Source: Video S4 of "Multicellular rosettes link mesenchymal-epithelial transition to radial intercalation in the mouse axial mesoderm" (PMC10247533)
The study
The authors use live and fixed imaging of mouse embryos to ask how axial mesoderm cells build the epithelium of the node and notochordal plate at the embryo surface, and what the polarity protein Par3 does in this.

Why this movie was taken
It is the control for a matching movie of a Par3 mutant. An intact embryo is cultured from about E7.25, distal side down, and imaged by confocal microscopy. ZO-1-GFP (white) marks tight junctions. The view is ventral, anterior up, a maximum-intensity projection, so signal on and below the surface is shown together. Both panels show the same embryo: right, unannotated; left, axial mesoderm ZO-1-GFP regions coloured by hand, with separate colours for regions tracked separately and yellow for the main cluster and anything the authors score as joined to it. The authors tell axial mesoderm cells at the surface from surrounding endoderm cells by their smaller apical areas. One frame every 12 min; printed clock 0.0 to 8.0 h. Scale bar 50 µm.

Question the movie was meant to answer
How do the ZO-1-GFP regions of the axial mesoderm behave over time in a control embryo, in number, size, shape and position relative to one another?

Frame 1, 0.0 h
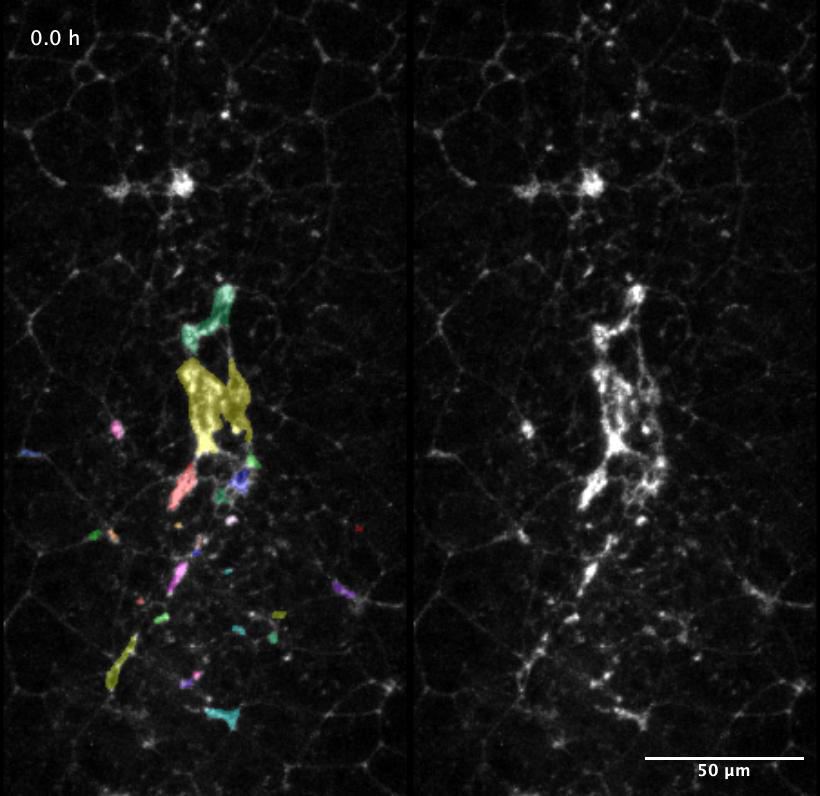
The ventral midline of this embryo is building a new epithelium from cells that start without one. In mouse gastrulation, axial mesoderm cells leave the anterior primitive streak and lie between epiblast and endoderm. Other work describes them gathering there as rosettes with Par3-dependent apical domains, which join one another as they push outward between endoderm cells to form the node and notochordal plate (PMC7618925). ZO-1, a tight-junction scaffold, reports where cells are assembling apical junctions. This control shows the normal sequence against which loss of Par3 can be judged.

At the start, assembly is under way but patchy. Endoderm cells form a continuous sheet, their thin ZO-1 outlines enclosing polygons roughly 20-30 µm across. At the midline, axial mesoderm cells have concentrated ZO-1 into a main cluster about 30 µm long, its dense mesh consistent with several small apical surfaces packed together. Separately scored regions lie just anterior and posterior to it, some nearly touching. Further posterior and lateral, about twenty mostly small foci are scattered, several along endoderm borders or at their corners, where emerging cells might probably insert.

The projection cannot tell which foci are already at the surface. Nor can one frame show whether these islands will grow, move together, join or disappear; that is what the tracking tests.

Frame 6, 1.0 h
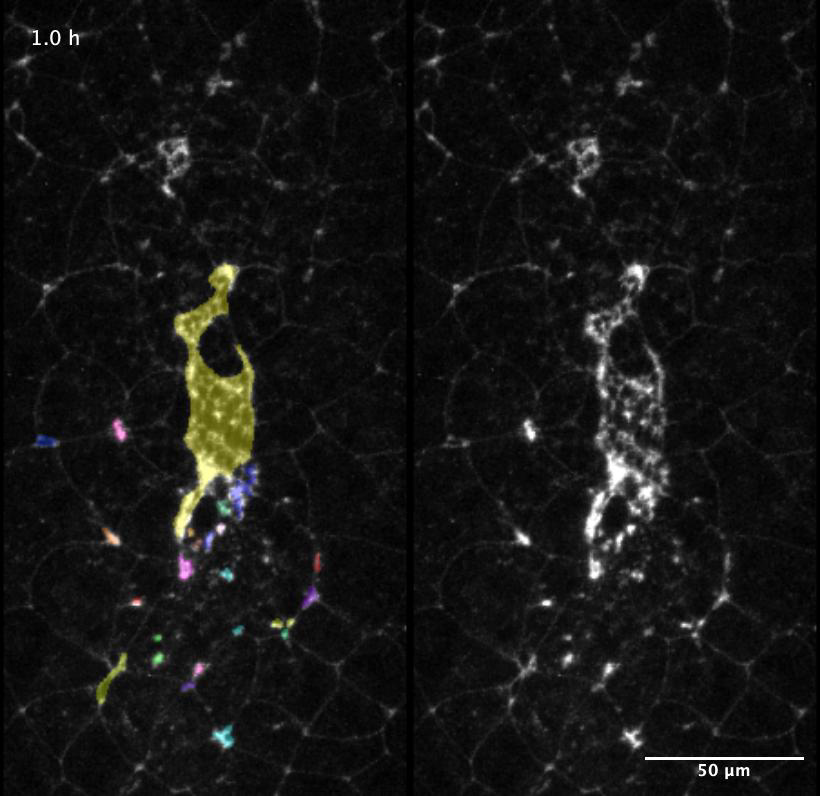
The axial mesoderm is joining separate junctional islands into one longer epithelial patch. By 0.8 h the authors score both the anterior and posterior-lateral regions as part of the main cluster, which now spans about 85 µm. These neighbours almost touched it at the start, so joining accounts for most of the gain. The three together also lengthened, from roughly 70 µm, suggesting that cells are spreading, rearranging or being added along the axis.

Within the original cluster, the cleft closed early and ZO-1 now outlines a more open mesh of small compartments, consistent with cells enlarging their apical surfaces while keeping shared junctions. The hole beneath the anterior arm could be endoderm not yet displaced.

Behind the cluster, the gap to the nearest midline focus has nearly closed, partly because the posterior arm extended toward it. Two foci on one flank moved about 10 µm toward the midline, while some on the other barely shifted, so convergence is uneven. Cell migration and tissue-wide movement remain possible drivers.

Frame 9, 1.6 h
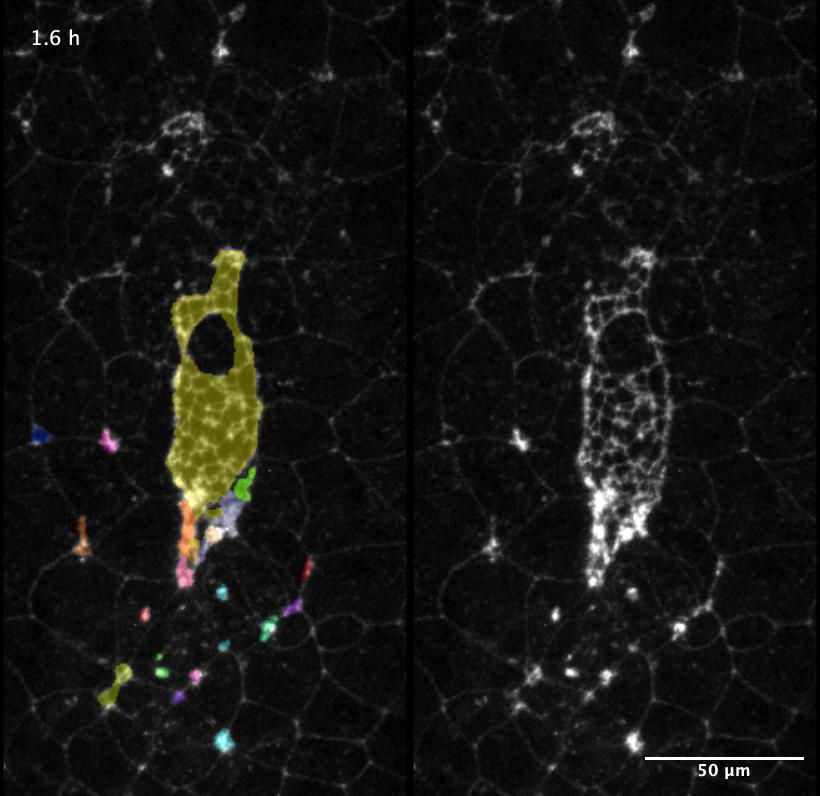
The axial mesoderm cells are turning their crowded junctions into a recognisable epithelium. ZO-1 that was clumpy at 1.0 h now outlines a connected mesh of small polygons, and the cluster's body widens from about 21 to 29 µm while also lengthening. The compartments that can be resolved roughly double, from about 25 to 50, without becoming larger on average. The gain therefore fits apices separating out of the clumps, or new ones being added, better than enlargement of those already visible. In another control embryo of this study, compact bright clusters were often scored as still beneath endoderm, so rising to the surface could contribute unseen.

By 1.4 h, scored axial mesoderm along one flank completes a rim around the hole, following a thin ZO-1 line that partly bridged the gap from the start. The enclosed area, about 15 by 20 µm with little internal ZO-1, fits a surrounded endoderm cell, though identity is unproven.

Behind the body, foci beside the posterior arm consolidate and the gap between them narrows to a slit. The arm is now scored separately, but its ZO-1 still touches the body, so this is not clear detachment. Lateral behaviour stays uneven: foci on one flank move roughly 5 µm inward, while one opposite moves about 9 µm outward, possibly carried by endoderm displaced as the cluster widens.

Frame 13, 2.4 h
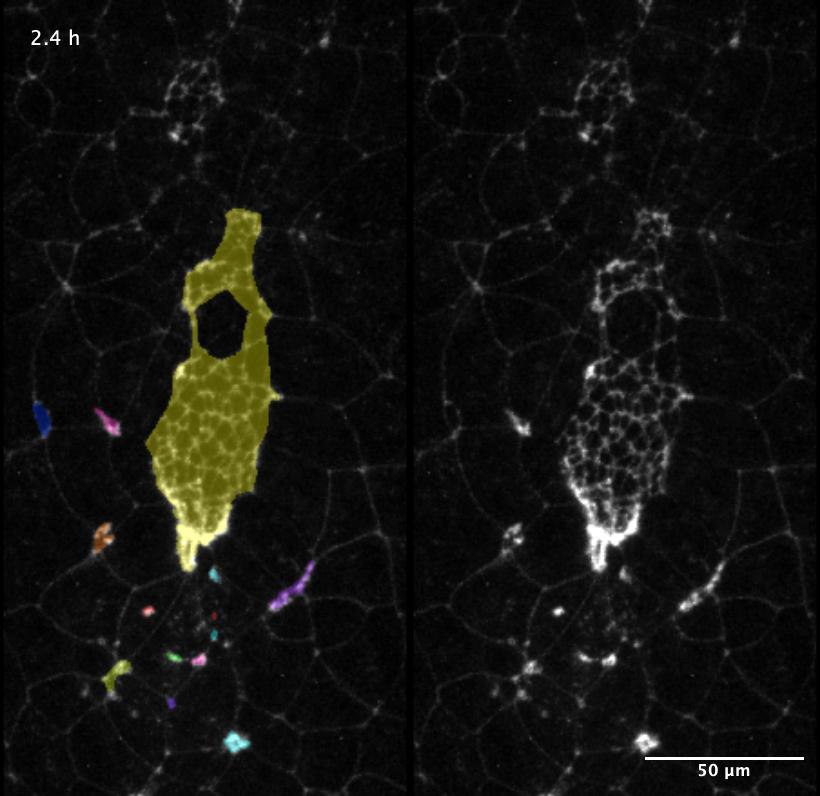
The axial mesoderm is taking its posterior islands into the main epithelium, then resolving them into separate apices. By 1.8 h the regions behind the body are scored as joined, and by 2.0 h the slit has closed, confirming that the arm had not detached. Dense ZO-1 retreats to the posterior edge as a polygonal mesh replaces it in front, consistent with tightly constricted apices opening out of the clumps. Resolved polygons rise from about 50 to 80, with little change in typical area. The body widens from about 30 to 37 µm. Including the arm, length grows only from roughly 107 to 114 µm, so joining explains most of the scored gain.

Islands also join away from the cluster: three on one flank become a single strand, shortening from about 30 to 20 µm along an endoderm border. Another moves about 7 µm inward while opening into small compartments, so apical opening may begin before joining. The enclosed presumptive endoderm cell enlarges slightly, from about 200 to 235 µm², so encirclement has not yet displaced it.

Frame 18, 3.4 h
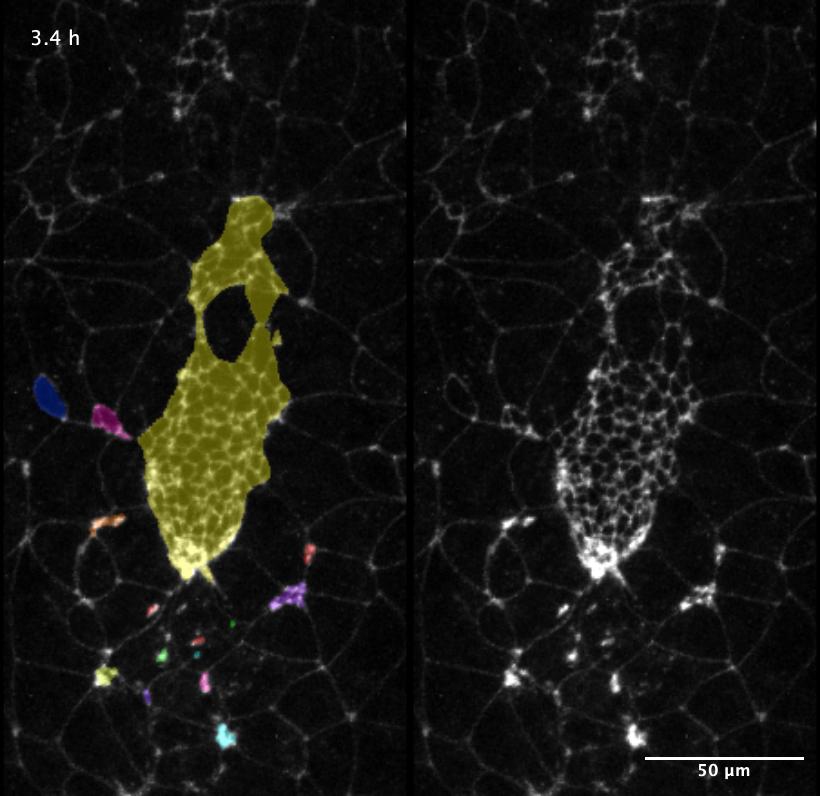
The axial mesoderm now grows more by resolving further apices within its epithelium than by collecting distant islands. The body widens from about 37 to 40 µm and the cluster lengthens from roughly 114 to 121 µm. Resolved polygons rise from about 80 to 105 while their typical area hardly changes, so apices opening out of dense clumps, or cells arriving from below, explain the growth better than general enlargement. A polygonal mesh replaces more of the clumped ZO-1 in the anterior arm and toward the posterior end. There, the narrow arm is drawn into a rounded tip, and the nearest midline island joins by 3.2 h.

Two islands on one flank enlarge while still separate. The nearer barely shifts its centre, yet its gap to the body shrinks from about 8 µm to no more than about 3 µm, so expansion on both sides can explain the approach without migration.

Other islands show that consolidation is neither steady nor irreversible. The strand opposite splits in two by 3.2 h, and the compartmented island near the posterior body loses its ring and stretches along an endoderm border, perhaps pulled by neighbouring cells. The presumptive endoderm cell remains enclosed and lengthens along the axis from about 21 to 24 µm. Most posterior foci stay separate, without clear convergence.

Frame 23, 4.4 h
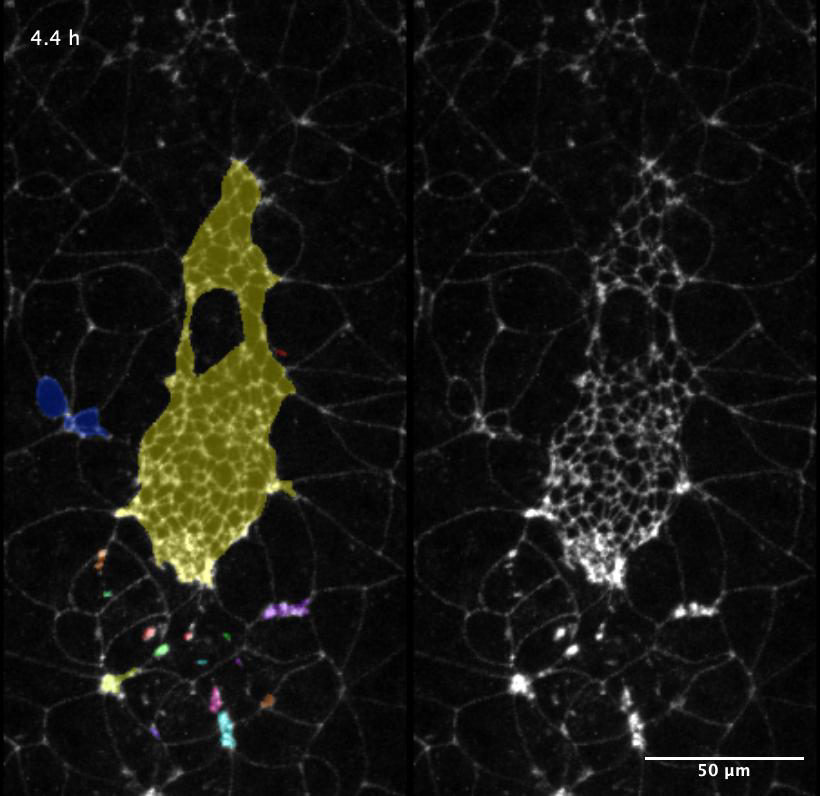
The axial mesoderm is lengthening its epithelium toward the anterior while adding flank islands behind. The cluster grows from about 121 to 134 µm, almost all at its anterior tip, where clumped ZO-1 opens into polygons. An unscored ZO-1 patch ahead moves equally far, so wider tissue movement may contribute. The body widens modestly, from about 40 to 44 µm, and the tapered posterior end broadens.

The two islands that join do so differently. One flank strand splits, and its nearer piece joins by 4.0 h after shifting only about 4 µm as the body widens toward it. The opposite focus sits at an endoderm corner and travels steadily about 20 µm inward and forward, joining by 4.4 h. Endoderm corners beside and ahead of it move the same way, roughly 8-14 µm forward and 6-9 µm inward, so converging endoderm probably carries it part of the way. Its posterior neighbour merely elongates along an endoderm border, so this flow is local to one stretch of the flank.

The paired flank islands link to each other by 3.8 h, but the inner one then draws back, leaving a gap to the body of about 9 µm. New small foci offset these joins, and the presumptive endoderm cell remains enclosed, stretched to about 26 µm along the axis.

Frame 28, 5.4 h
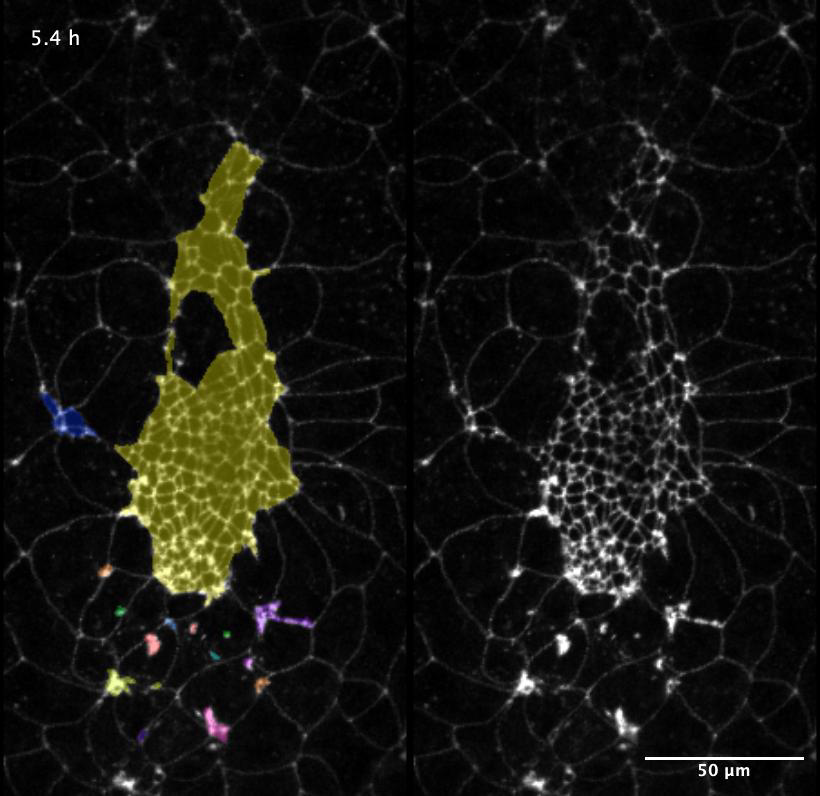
The axial mesoderm now broadens mainly by resolving more apices within the epithelium it has already gathered. The body widens from about 44 to 52 µm, partly because the flank focus that joined earlier spreads from a bright knot into a wedge of open compartments, suggesting recruited cells expand their apices after joining. The clumped ZO-1 at the posterior end becomes a polygonal mesh as that end broadens from about 16 to 24 µm and advances 6 µm. Across the cluster, resolved polygons rise from about 130 to 165 without growing in typical area.

The cluster lengthens from about 134 to 146 µm, half at each end. The anterior arm narrows near its base as it extends beyond the enclosed cell, consistent with stretching or cell rearrangement; endoderm ahead also moves forward. The presumptive endoderm cell remains enclosed and enlarges to about 370 µm² by 5.2 h, although one side of its rim thins to a strand.

Separate islands compact locally instead of streaming inward: two posterior foci fuse and shorten from about 20 to 10 µm. The body closes much of its gap to the nearest midline foci by advancing. The outer lobe of the paired flank islands shrinks, so apical opening is reversible outside the cluster.

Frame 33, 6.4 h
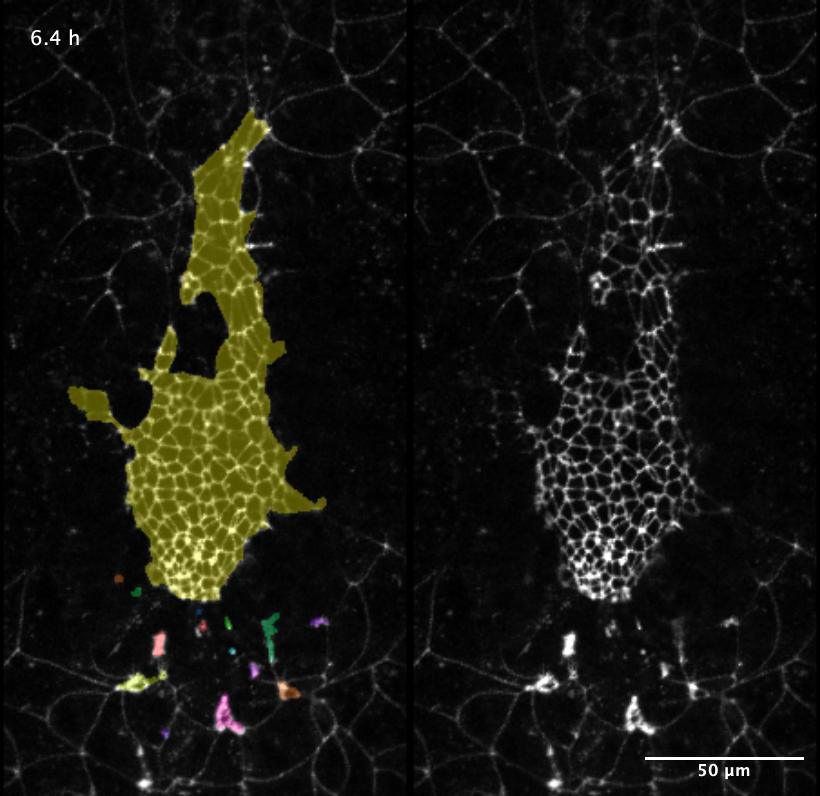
The axial mesoderm is refining one continuous epithelium and extending it anteriorly. The cluster lengthens from about 146 to 155 µm, all at its anterior tip, and endoderm ahead moves forward roughly 7 µm, so wider tissue movement probably contributes. The body stays about 50 µm wide while bright knots along one flank resolve into polygons and its margin smooths, suggesting junction remodelling more than bulk expansion. Clumped ZO-1 persists at the posterior end.

The paired flank islands reopen compartments, move about 6 µm inward and meet a spur from the body by 5.8-6.0 h. They are scored as joined at 6.4 h, though only by a narrow bridge.

The rim around the presumptive endoderm cell thickens, then opens by 6.2 h, so axial mesoderm no longer encircles it. Neighbouring endoderm outlines fade, perhaps leaving the imaged depth, so a weak junction may persist there.

Posterior islands still show no common convergence: one splits by 5.8 h, and another moves about 9 µm outward.

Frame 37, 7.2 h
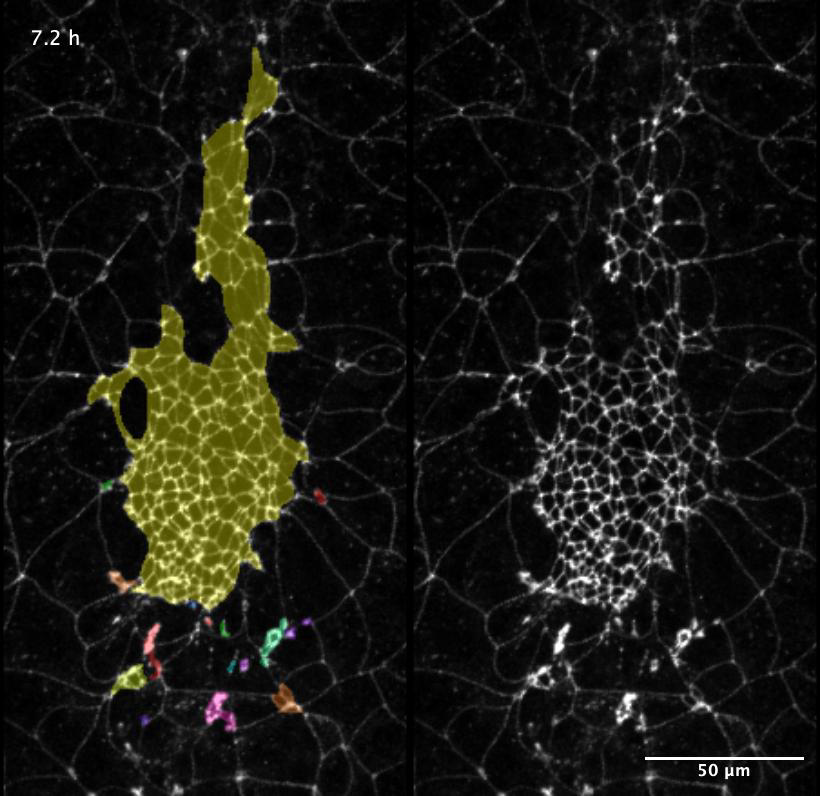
The axial mesoderm is stretching forward while its flank junctions keep remodelling. The cluster lengthens from about 155 to 177 µm, nearly all anteriorly. Endoderm beside the arm moves forward roughly 10 µm, so tissue movement may carry part of this advance. Because the tip outpaces the arm's middle and narrows to a neck, stretching or cell rearrangement probably contributes too. Behind, the blunt end broadens from about 22 to 30 µm as some clumped ZO-1 opens into polygons.

The paired flank islands strengthen their connection, gaining a second link to the body by 7.0 h and enclosing an oval space that may hold an endoderm cell. Opposite, a spur shortens and leaves its tip as a separate focus by 6.8 h, so scored joining remains reversible.

Endoderm outlines return by 6.6 h, so their earlier fading was probably loss of imaged depth; some newly visible foci may likewise be old. The first enclosure stays open, supporting true loss of its axial mesoderm rim.

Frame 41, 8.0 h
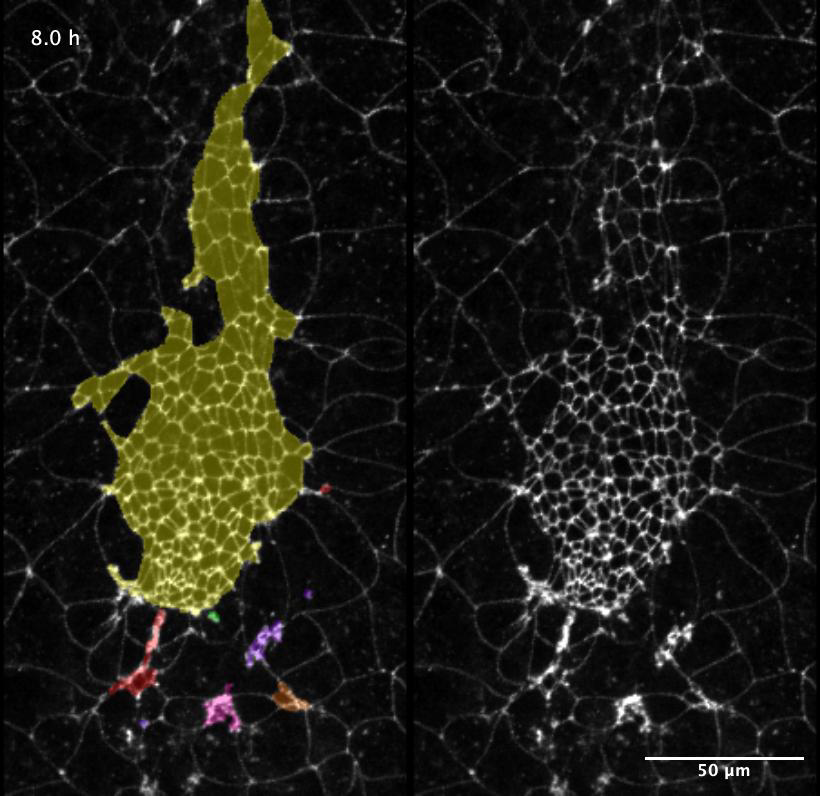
The axial mesoderm ends the movie as one continuous epithelium that is still stretching forward. The cluster reaches at least 193 µm, a minimum because its tip meets the field edge by the end. Movement is graded: the tip region advances about 12 µm, the arm's middle 7 µm and its base 4-5 µm, while the posterior end hardly shifts. Anterior endoderm also advances roughly 9 µm but beside the arm base barely moves, so shared axial stretch probably contributes. The arm's middle widens from about 14 to 19 µm, yet its polygons do not clearly enlarge on average, so added or rearranged cells may fill it as it extends.

The body broadens from roughly 55 to 60 µm, and two adjacent flank foci join by 7.4 and 7.6 h. Resolved polygons in the whole cluster rise from about 205 to 245. Behind it, islands fuse with one another and one strand elongates almost to the body. Joining, and perhaps loss of tiny foci, cuts separate regions from about 17 to nine. The thin rim around the second enclosure is scored open only at 8.0 h. Clumped ZO-1 persists posteriorly, so assembly there remains unfinished.

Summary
Axial mesoderm cells build epithelium by assembling ZO-1 junctions in separate islands, joining islands to a central cluster and resolving tightly packed clumps into a polygonal mesh. At 0.0 h, a main cluster about 30 µm long lay among more than twenty mostly small, scattered regions. Neighbouring anterior and posterior-lateral regions joined by 0.8 h, and those behind by 1.8-2.0 h. The body widened from about 21 µm at 1.0 h to 37 µm at 2.4 h as its clumped junctions resolved.

Growth then came mainly from a rising number of resolved apices and from forward extension, with occasional flank islands added. Resolved polygons rose about fivefold, from roughly 50 at 1.6 h to about 245 at 8.0 h, while their typical area stayed near 20-25 µm². Opening of unresolved apices, joining islands, cells arriving from below and division could all supply them; the movie does not separate these. From 4.4 to 8.0 h the cluster lengthened from about 134 to at least 193 µm, mostly anteriorly, while endoderm ahead also moved forward. The body reached about 60 µm wide. Joining remained reversible: a spur shed its tip by 6.8 h. At 8.0 h one large epithelium dominated, with about nine separate regions and unfinished, clumped junctions behind.

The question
In this control, many small ZO-1 regions consolidate into one dominant, continuous epithelium. Separate regions fall unevenly to about nine, with splits and new foci along the way (0.0, 4.4 and 8.0 h). The main cluster grows at least sixfold in length and changes from clumps to a mesh with an anterior arm and broad body (1.6, 6.4 and 8.0 h). Near neighbours join early. Later gaps close through island movement, in one case together with converging endoderm (3.4-4.4 h), and through body expansion, while posterior islands show no common convergence.

The movie answers the descriptive question clearly for the main cluster but partly for small foci, because projection and changing imaged depth confuse emergence with visibility. It is one embryo, hand-scored, and does not establish mechanism or Par3's role. Another control movie of the study shows several sizeable islands side by side, so a single dominant cluster may not be the only normal pattern.

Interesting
1. Posterior apices stay small and ZO-1-dense (4.4-8.0 h): at the end their typical area is about 13 µm², against about 26 µm² in the anterior arm. With the polygon count rising and typical size steady, the posterior end could be where new cells join and mature. The gradient is clear; continuing addition is a guess. Photoconverting posterior cells and tracking their apical areas with a membrane marker would test it.

2. A presumptive endoderm cell is encircled by 1.4 h, enlarges from about 200 to 370 µm² by 5.2 h, then is released when the axial mesoderm rim opens by 6.2 h. Its growth along the axis suggests stretching with the tissue around it. Endoderm might be cleared by junction remodelling rather than extrusion. I am fairly sure of the opening, less of cell identity. An endoderm lineage label with depth-resolved imaging would test both.

3. An unscored anterior patch opens from bright knots into small compartments by 1.6 h and moves forward ahead of the cluster to 4.4 h. It could be more anterior axial mesoderm assembling separately, carried by shared tissue stretch. Its behaviour is visible; its identity is uncertain. Lineage labelling for Brachyury or Foxa2 history, with endoderm excluded, and tracking both tissues would test this.

